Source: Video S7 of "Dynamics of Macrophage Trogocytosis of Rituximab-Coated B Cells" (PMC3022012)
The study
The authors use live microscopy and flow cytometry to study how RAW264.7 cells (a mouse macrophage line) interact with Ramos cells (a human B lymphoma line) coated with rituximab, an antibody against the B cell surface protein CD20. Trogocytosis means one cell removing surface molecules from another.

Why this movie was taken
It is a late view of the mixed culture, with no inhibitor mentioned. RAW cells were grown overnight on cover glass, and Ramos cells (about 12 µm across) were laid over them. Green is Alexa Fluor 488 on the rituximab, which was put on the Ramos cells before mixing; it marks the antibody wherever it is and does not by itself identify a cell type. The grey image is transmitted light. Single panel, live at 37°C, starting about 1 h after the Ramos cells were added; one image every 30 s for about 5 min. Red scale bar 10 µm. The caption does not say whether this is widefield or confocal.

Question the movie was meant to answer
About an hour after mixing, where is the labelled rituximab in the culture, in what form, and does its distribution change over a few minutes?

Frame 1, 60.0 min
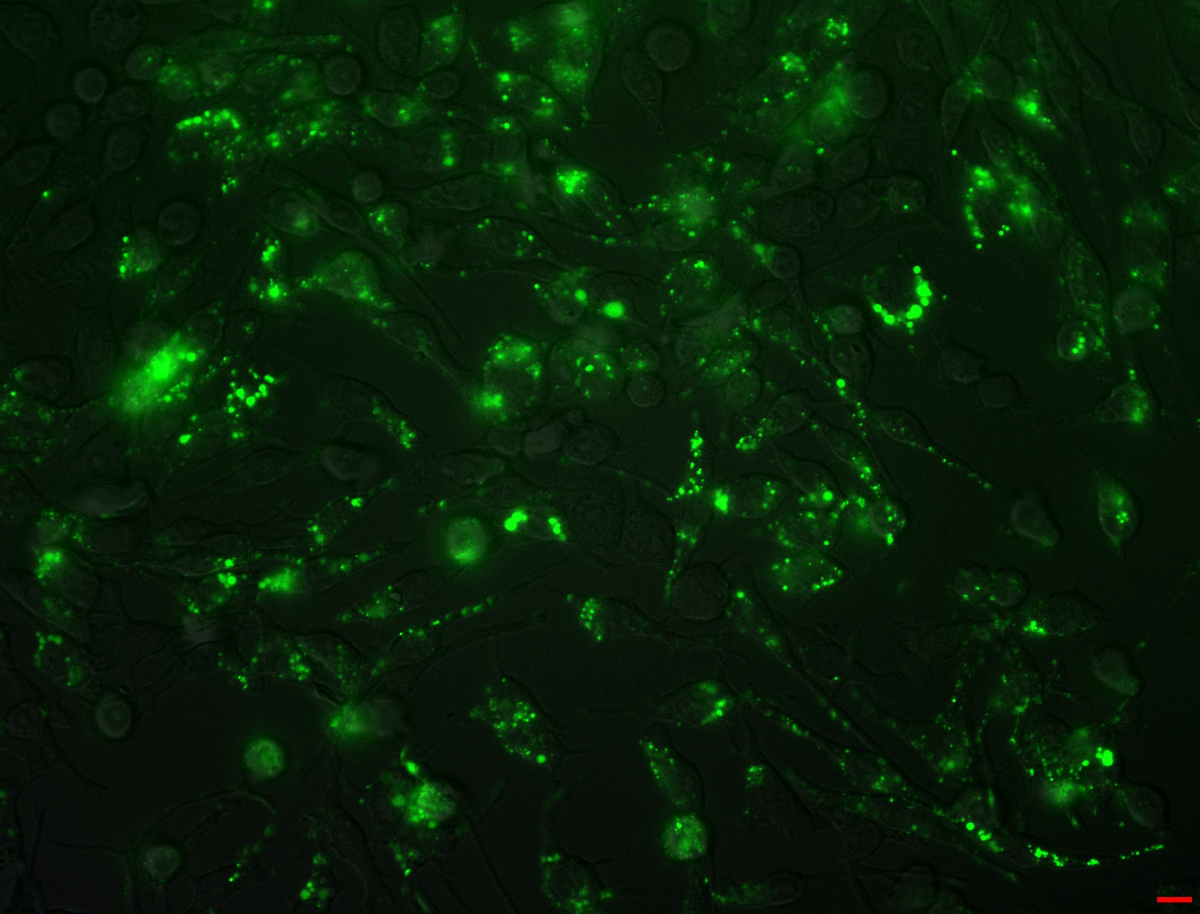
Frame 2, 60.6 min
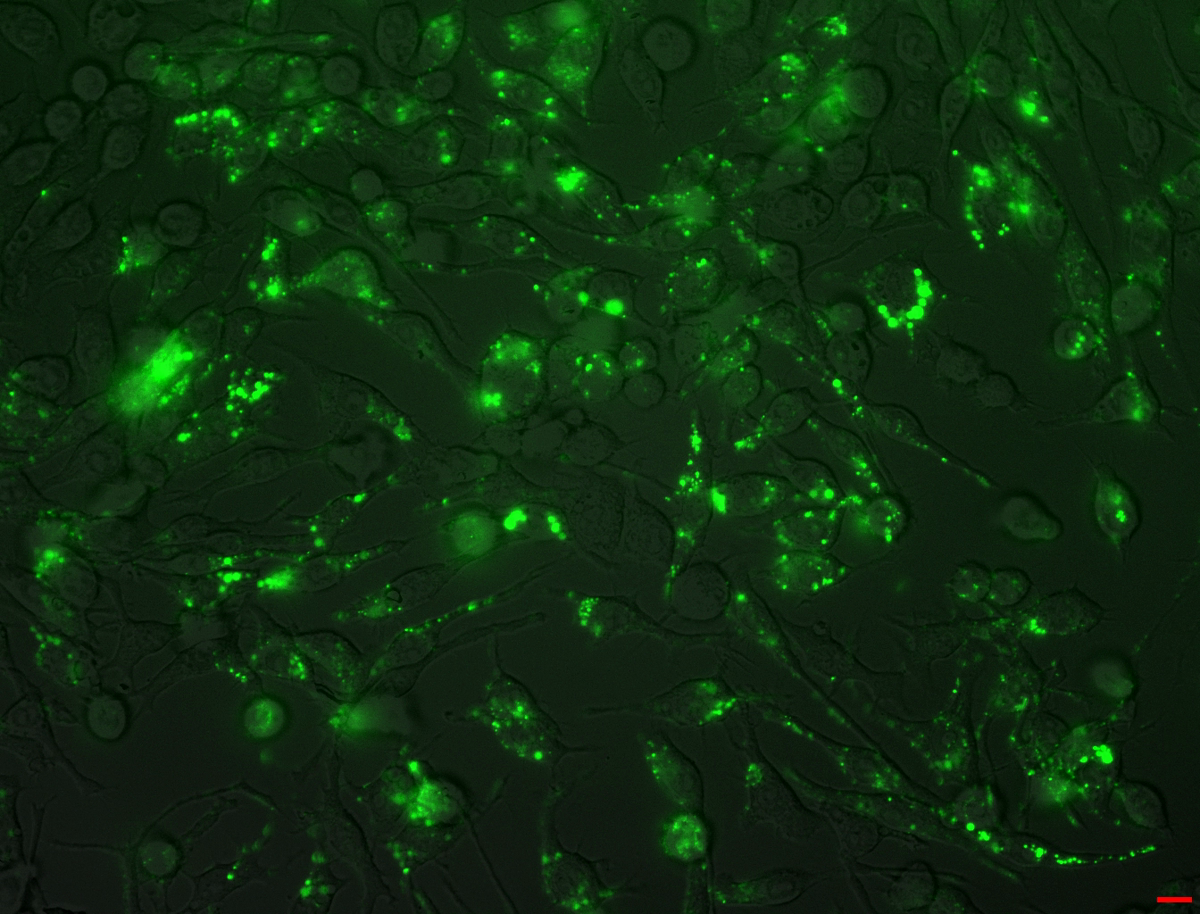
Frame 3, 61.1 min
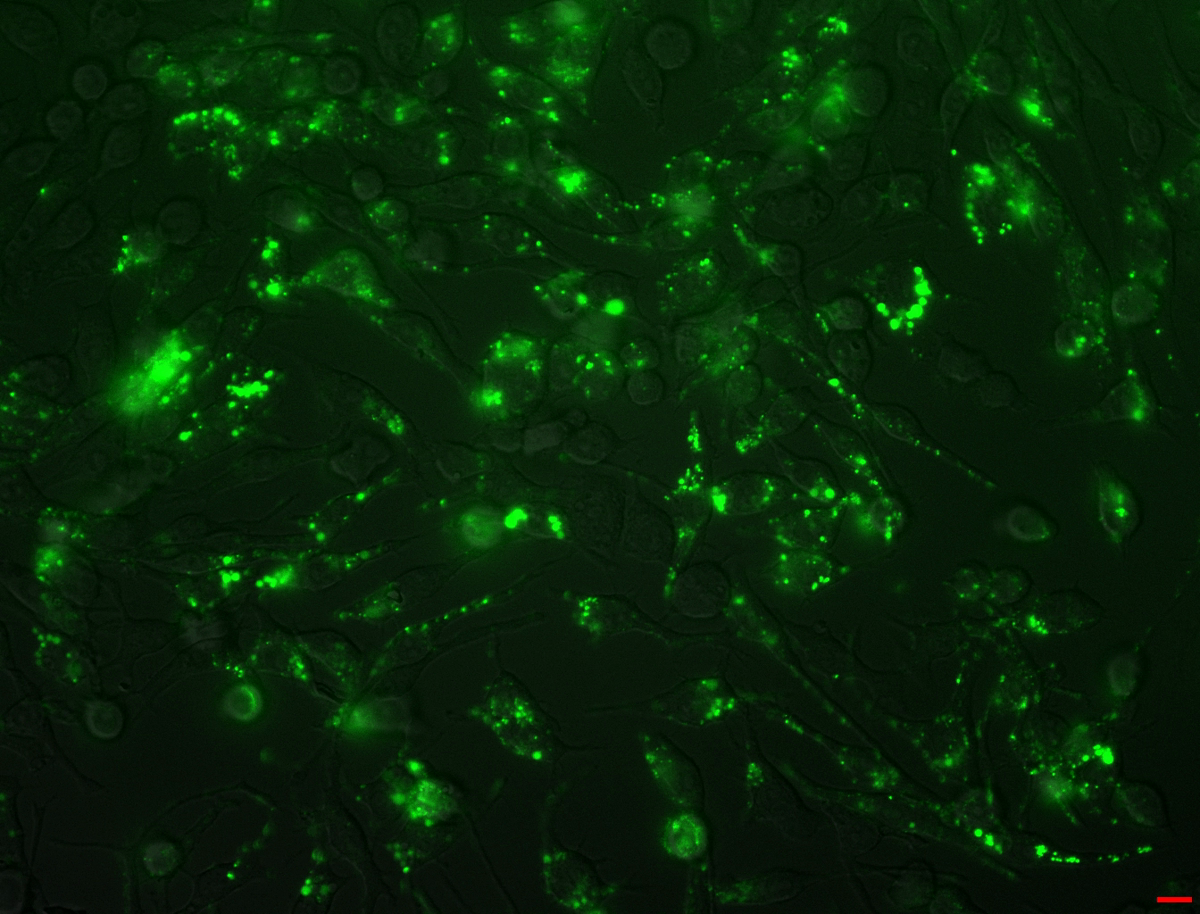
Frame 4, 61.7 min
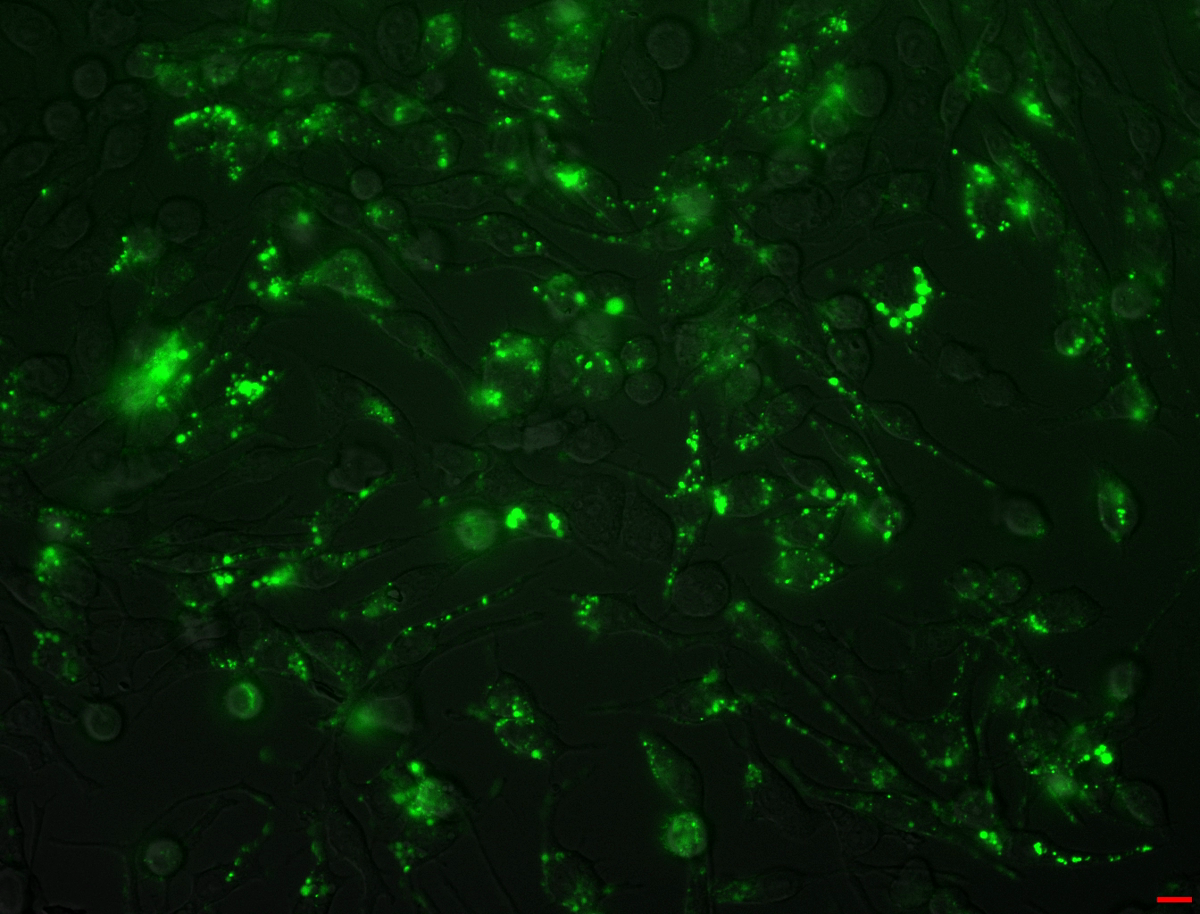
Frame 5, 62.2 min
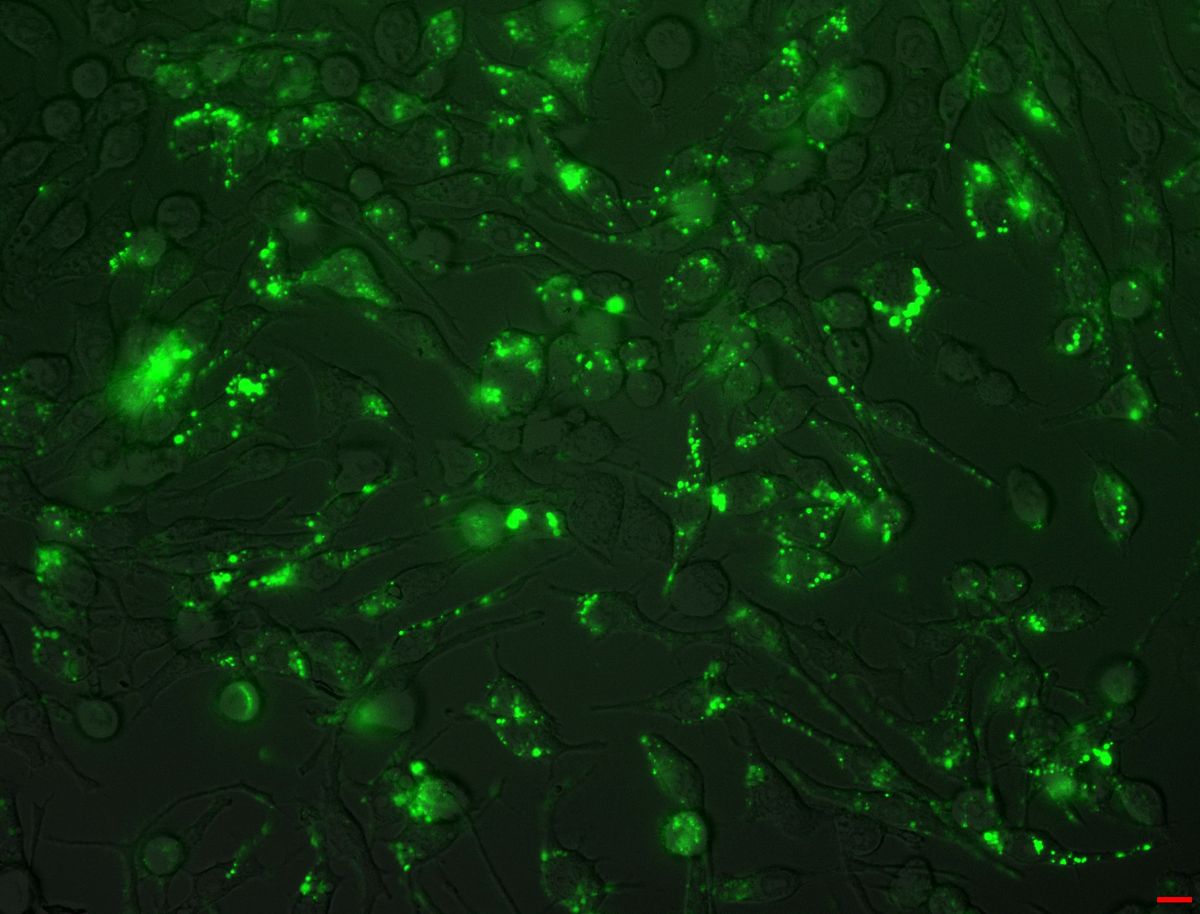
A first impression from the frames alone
Round cell held at a process hub with rituximab concentrated at the contact, possibly an active trogocytosis site. Seen: a dim round cell sits at the meeting point of several processes. Its label is a hazy fan, strongest on the side facing the hub and faint on the rest of the body. The bright centre persists but drifts several micrometres away from the hub, and the bright strands at the hub weaken later. The notes do not discuss this cell. Known: Fcγ receptor engagement can gather rituximab-CD20 at the contact before removal. Inference: this may be one of the few contacts still working at 60 min, or a B cell pulling away while tethered by its capped antibody. Haze suggests it lies above focus, so widefield blur could create the fan.

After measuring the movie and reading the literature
One rear-capped B cell leaves macrophage processes
In one cell out of one, a B cell with its antibody gathered at one end moves about 9 µm away from a junction of macrophage processes in five minutes with that antibody cap trailing; this resembles the rear-capped crawling B cells the paper already describes, and neither removal of antibody nor a tether is shown.

The tests that would settle this (separate membrane dyes, z-stacks, Fc receptor block) cannot be run on this movie, and everything below about the cell in question rests on one cell in ten frames.

What is seen: in the lower left, a smooth elongated cell lies against a junction of thin processes, with rituximab gathered on its junction-facing side. It is not held there. After drift correction, good to 0.3 µm in six control areas, the label centre moves 9 µm away in five minutes and the cell about 10 µm. The motion is uneven, 0.3-2.4 µm per frame. The label trails the cell centre throughout, 4- to 12-fold brighter at the back than at the front, though blurred.

This co-movement argues against an evenly labelled cell blurred over fixed vesicles, whose glow would stay at the hub. It also argues against antibody being retained by the macrophage processes. Hub puncta fade by about three quarters against 3-22% in controls, and one remains on a process, but they are present from frame 1 and their loss mixes fading, defocus and lost overlap with the cell. No labelled tether is resolved.

Some results count against a tidy story. The cap disc loses 27% of its signal and the whole-cell disc 8%, while the front quarter brightens and the asymmetry falls threefold. Relaxation of the cap, defocus, bleaching or small transfer could each do this. About six of eight other loose cells in the movie also move or change shape by eye, including round ones, and none has as strong a cap. So motion alone does not prove crawling, and I lowered my estimate.

Comparison: in Video S2 one tracked free Ramos cell crawls with a bright rear cap and dark front. Capped cells away from RAW cells appear in 3 of 5 movies. In S3 and S4 captured cells stay put while granular label collects on the RAW side. A capped cell clearly leaving a RAW contact appears in 0 of 5.

The source paper already reports rituximab at the rear of motile Ramos cells, reversibly and without RAW contact, and concentration at RAW interfaces. It cites S7 only for vacuoles, and Figures 1-7 do not show this cell.

My reading, about 60%: a uropod-last Ramos cell moving off macrophage processes, ordinary for this system. Passive drift is the main rival. Escape after partial trogocytosis is possible but untested.

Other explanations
1. Passive drift of a loose cell that happens to carry a one-sided label: about 15%. For: other loose round cells in the field move. Against: elongated shape with the cap trailing throughout; directions differ between cells, so there is no common flow.
2. Active trogocytosis with macrophage-driven gathering at the contact: about 10%. For: puncta lie between cell and hub in frames 1-3 and some stay behind; cap signal falls 27% by frame 10. Against: the cap leaves with the cell, whole-cell signal falls only 8%, and no punctum was seen passing into a process. In S3 and S4 captured cells stay put while granular label collects on the RAW side.
3. Cell pulling away while tethered by capped antibody: about 10%. For: the cap faces the hub; motion slows at times. Against: a trailing uropod looks the same, and no labelled strand spans the gap. An unlabelled or out-of-focus tether is not excluded.
4. Evenly labelled cell blurred over bright macrophage vesicles: about 5%. For: defocus, and hub puncta add to the signal in frames 1-3. Against: the haze leaves the hub and travels with the cell.
5. Stage drift: excluded (residual at most 0.3 µm in six areas). Display scaling limits all intensity comparisons.

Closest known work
PMC3022012 (source, opened) is nearest: same cells and antibody, rear cap on motile Ramos cells, interface enrichment. Left as new: only the departure of one capped cell from RAW processes, with contact unproven.
PMC12716991 (opened, passages only): RAW264.7 trogocytosis of opsonised Raji, Jurkat and HL60 cells depends on cortical tension; no uropod or departure in the passages returned.
PMC2965768 (abstract opening only): T cells contact targets preferentially by the uropod, where HIV-1 Gag is enriched; different cells and cargo.
PMC2808253 (abstract opening only): lamellipodium front and uropod rear is normal in migrating leukocytes.

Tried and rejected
Stage drift and brightness cycling as causes of the motion. Blur over static vesicles. A sector measure of a nearby loose cell: its mask merged with neighbours, so ratios and positions were discarded. Point sampling of S2 cap intensity partly missed the cap; only speed and images used. My first wording "steady", "no slowing" and "no net loss" was withdrawn after a check. Five searches found no published report of this event, which is weak evidence of absence.

